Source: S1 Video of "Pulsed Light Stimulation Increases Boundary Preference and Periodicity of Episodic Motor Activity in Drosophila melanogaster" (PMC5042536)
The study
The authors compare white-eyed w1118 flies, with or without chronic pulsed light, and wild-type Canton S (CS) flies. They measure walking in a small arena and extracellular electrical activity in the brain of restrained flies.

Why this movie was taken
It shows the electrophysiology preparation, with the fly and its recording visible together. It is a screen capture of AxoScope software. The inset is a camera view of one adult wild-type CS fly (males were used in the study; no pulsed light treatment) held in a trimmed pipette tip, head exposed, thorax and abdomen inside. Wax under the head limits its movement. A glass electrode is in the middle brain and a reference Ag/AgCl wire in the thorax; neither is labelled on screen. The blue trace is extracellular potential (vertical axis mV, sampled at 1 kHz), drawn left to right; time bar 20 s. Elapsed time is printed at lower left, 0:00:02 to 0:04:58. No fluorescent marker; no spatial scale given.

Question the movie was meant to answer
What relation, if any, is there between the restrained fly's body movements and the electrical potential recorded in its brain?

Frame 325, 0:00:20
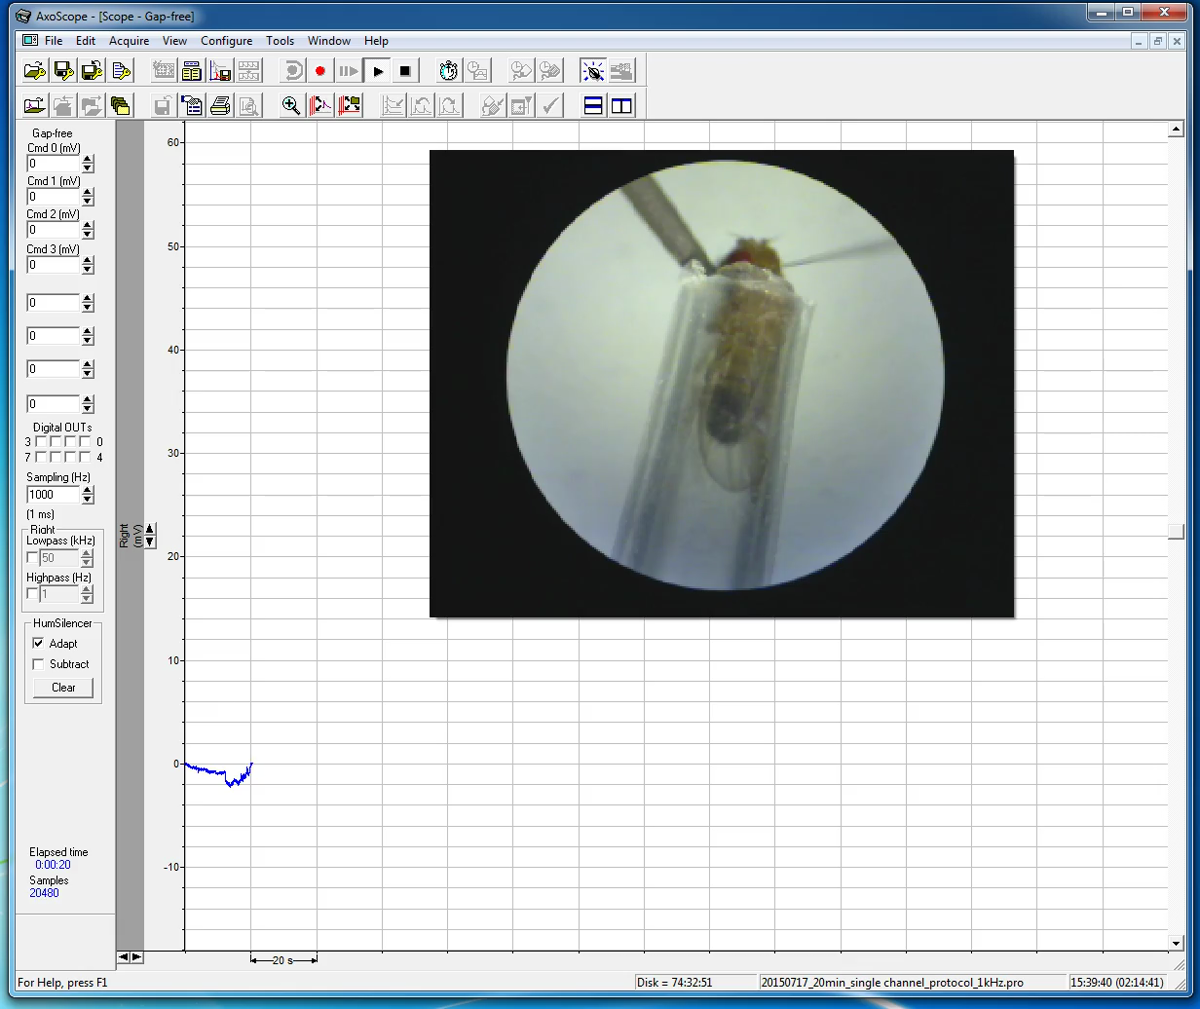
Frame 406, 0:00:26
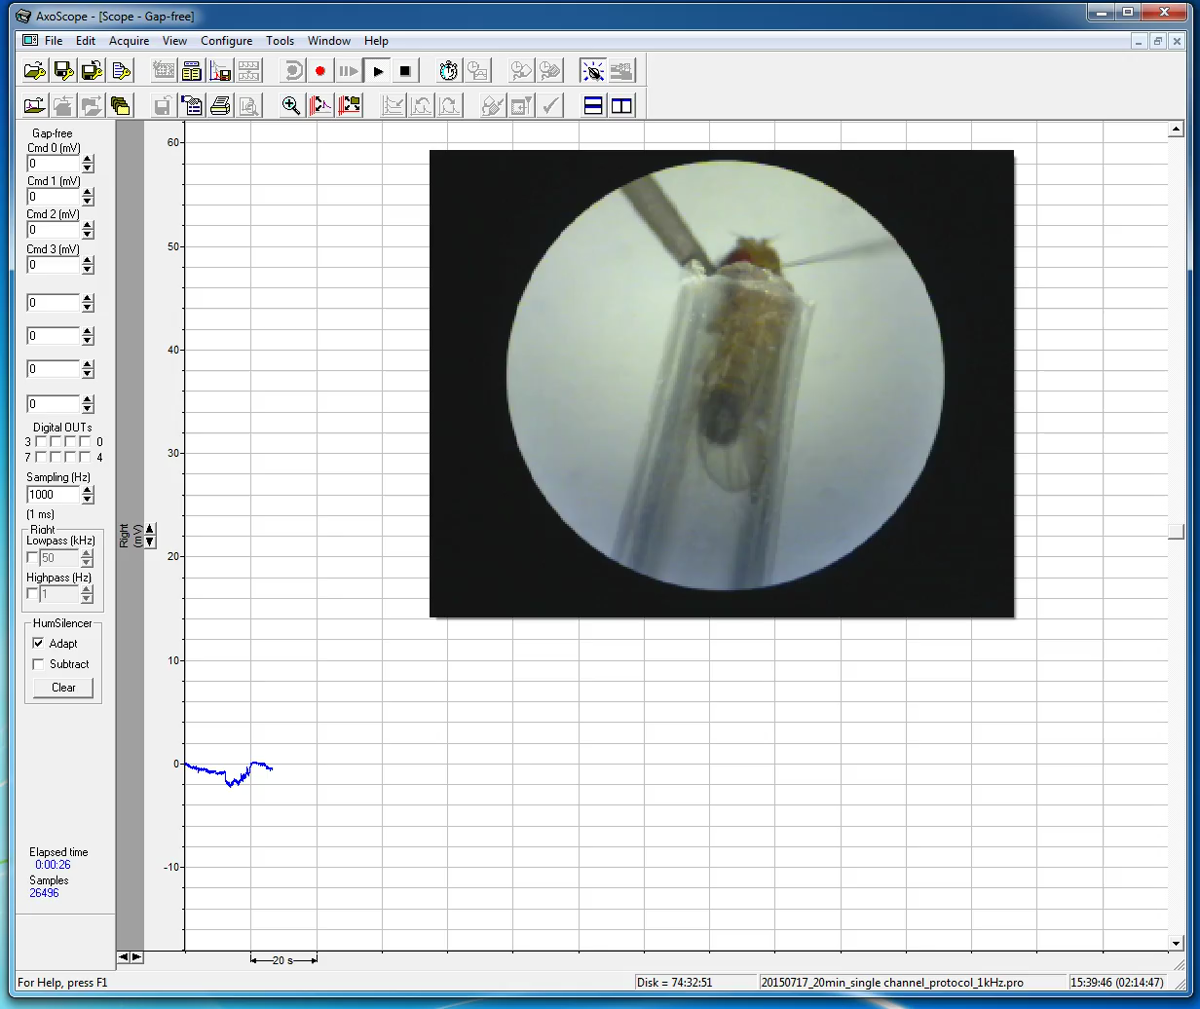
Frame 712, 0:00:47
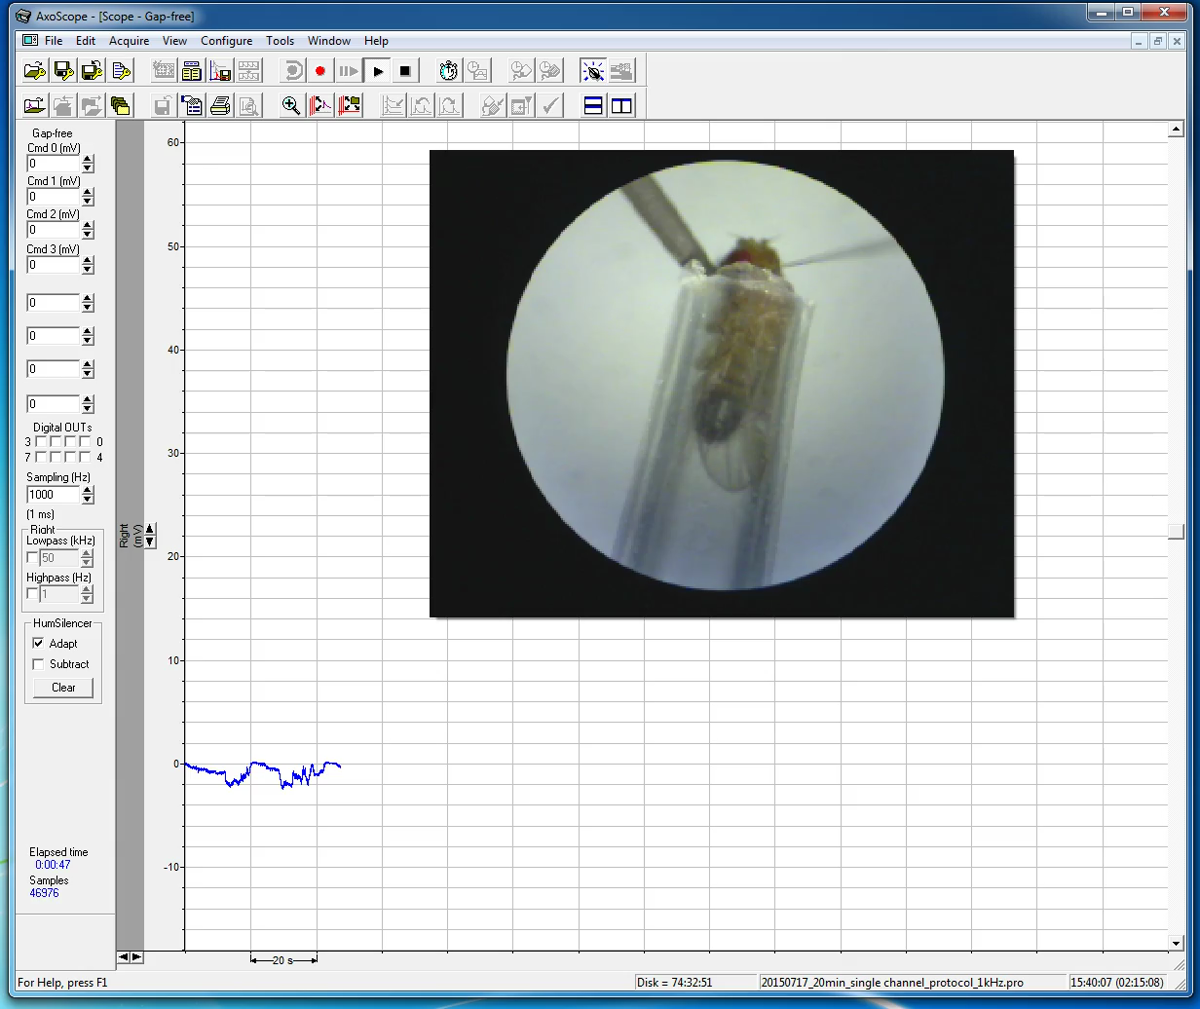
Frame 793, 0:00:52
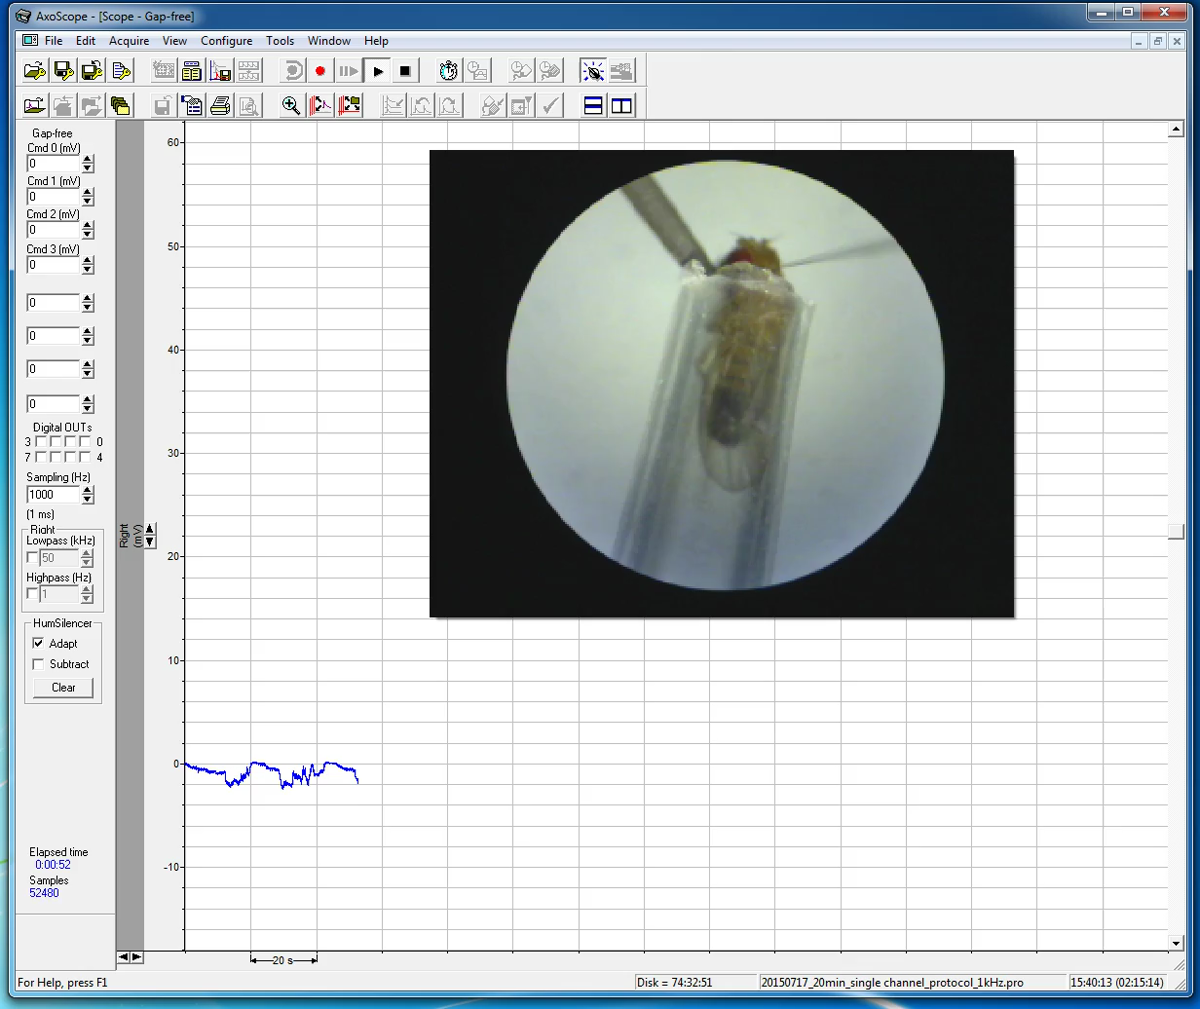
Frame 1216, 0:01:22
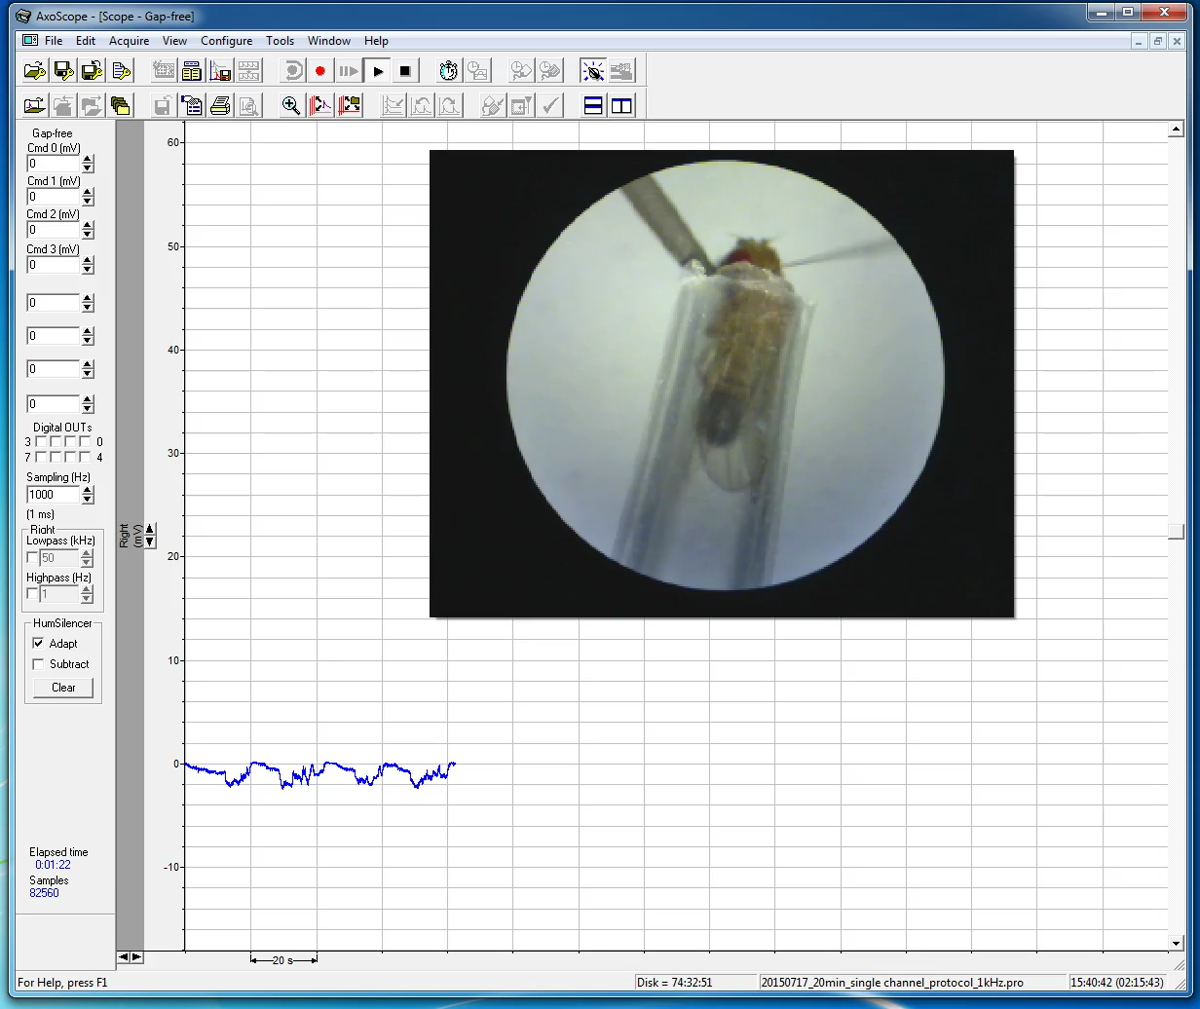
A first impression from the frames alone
Each struggling bout coincides with a negative, jagged shift of the recorded potential, and rest coincides with the smooth phase. Seen: in all twelve episodes visible movement falls within a phase about 1-2 mV negative. The body is still in the smooth phases, and the potential returns to about 0 each time. Established: insect brains send descending motor commands and receive ascending feedback, and an extracellular electrode sums many currents. Inference: a slow brain-wide active state, or the ionic shift it causes, accompanies motor bouts. A slow DC-like shift is a less usual correlate than spikes. The thoracic reference sits among muscles, so the source could be muscular.

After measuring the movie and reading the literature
Fly struggling coincides with negative brain voltage shifts
In one restrained fly, all 12 struggling bouts came with a drop of about one millivolt and a jagged trace in the voltage between brain and thorax, as the paper already reports; whether brain, muscle or electrode makes that signal has not been tested.

The cause of this signal cannot be tested from the movie: there is no muscle recording, no reference outside the thorax, no cut-connective or dead-fly control, and no second filmed fly. What can be tested is the coincidence, and it holds.

A wild-type fly held in a pipette tip alternates between struggling and stillness while the voltage between brain and thorax is drawn on screen. In 12 of 12 struggling bouts the potential steps down by about 0.7-1.5 mV; its median is -1.24 mV in bouts and -0.39 mV in rest. Read the other way, 12 of 12 phases below -1 mV contain movement, and the result does not depend on the movement threshold. Time-shifted or shuffled bouts never match it, and parts of the picture without the moving body show no relation.

The first reader's flat rest near zero needs correcting. After a bout the potential peaks near zero and then falls by 0.35-1.16 mV while the fly is still, in 12 of 12 rests. 

Inside bouts the evidence is mixed. The potential stays negative in 22 of 22 short pauses, which suits a state lasting the whole bout. But it is already half recovered before the last movement in 10 of 12 bouts; only one bout shows a clear outlasting shift. The trace is more jagged when movement is larger in 11 of 12 bouts, and the potential is weakly more negative 1-2 s after larger movement. Which comes first at onset is not resolved at this sampling.

Head, electrode and visible wire do not shift between phases, so gross displacement is unlikely. A brain-wide active state is plausible from imaging of walking and, less consistently, flailing flies. Muscle potential at the thoracic reference remains a full rival. I put a major brain contribution at about 0.45.

The finding is in the source paper. It says the activity was always associated with struggling in three experiments, and Fig 3A plots the same negative jagged phase, and in most traces the falling rest phase, in wild-type flies; Fig 4 shows the two phases in light-treated flies. It calls the pattern centrally generated without, in the text I read, a muscle control. What remains is a set of numbers for one fly and a caution about the reference. A head reference with simultaneous thoracic muscle recording would decide.

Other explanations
1. Thoracic muscle potential at the reference wire (about 0.35). For: Ag/AgCl wire in the thorax of a struggling fly (Methods); jaggedness tracks movement in 11/12 bouts. Against: negative level holds in 22/22 pauses, but most are 0.6-1.7 s and contraction without visible movement is possible. Untested.
2. Movement or junction artefact at an electrode (about 0.15). For: timing, jaggedness. Against: no visible head, electrode or wire shift; no zero-lag scaling; slow fall in still rest. The wire tip inside the thorax is not visible. Untested.
3. Ionic (potassium) shift and clearance, a form of the favoured reading: would suit the post-bout peak and slow fall. In Drosophila brain, anoxia gave -23 mV with a potassium surge (PMC3236231), far larger and of another cause. No ion measurement here.
4. Spreading depolarisation (<0.03): 1-2 mV and recovering about every 24 s; such preparations were rejected.
5. Display, splice or compression artefact: control regions and a continuous sweep after the restart speak against it.

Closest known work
PMC5042536 (opened; source, nearest): same finding in the same movie. Left as new: only the numbers linking movement to potential in this one fly, and the fall in rest, which Fig 3A already shows. 
PMC10168698 (opened, passages): global calcium change tied to walking, less with flailing; severing the brain-VNC connection left hardly any brain activity in forced walk. Imaging, not DC potential. 
PMC6395010 (opened, passages): near-whole-brain imaging; global increase in walking, not grooming. 
PMC9840979 (opened, passages): restrained flies alternate flailing and immobility; behaviour, no brain recording in the passages read. 
PMC5704022 (opened, passages): fly LFP time-matched with movement, thoracic reference in the multichannel set-up; sleep oscillations; a 1-100 Hz filter in the two-channel set-up would remove a slow shift. 
PMC3012687 (opened, passages): optic-lobe LFP in tethered flight, considers muscle activity. 
PMC3236231 (opened, passages): brain DC and potassium shifts in anoxia.

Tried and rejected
Withdrawn from my first version: 'unrelated to movement size' (a weak relation appears at 1-2 s lag, and jaggedness tracks movement) and any general claim that the shift outlasts movement (clear in 1 of 12 bouts; recovery leads in 10 of 12). Phase-correlation registration failed its control (0.3 px recovered as 0.02-0.16), replaced by least squares, which passed. Lead of potential over movement: not resolved. Visible displacement of head or electrodes: none found. Literature searches gave the source paper as the only direct match, within open titles and abstracts.

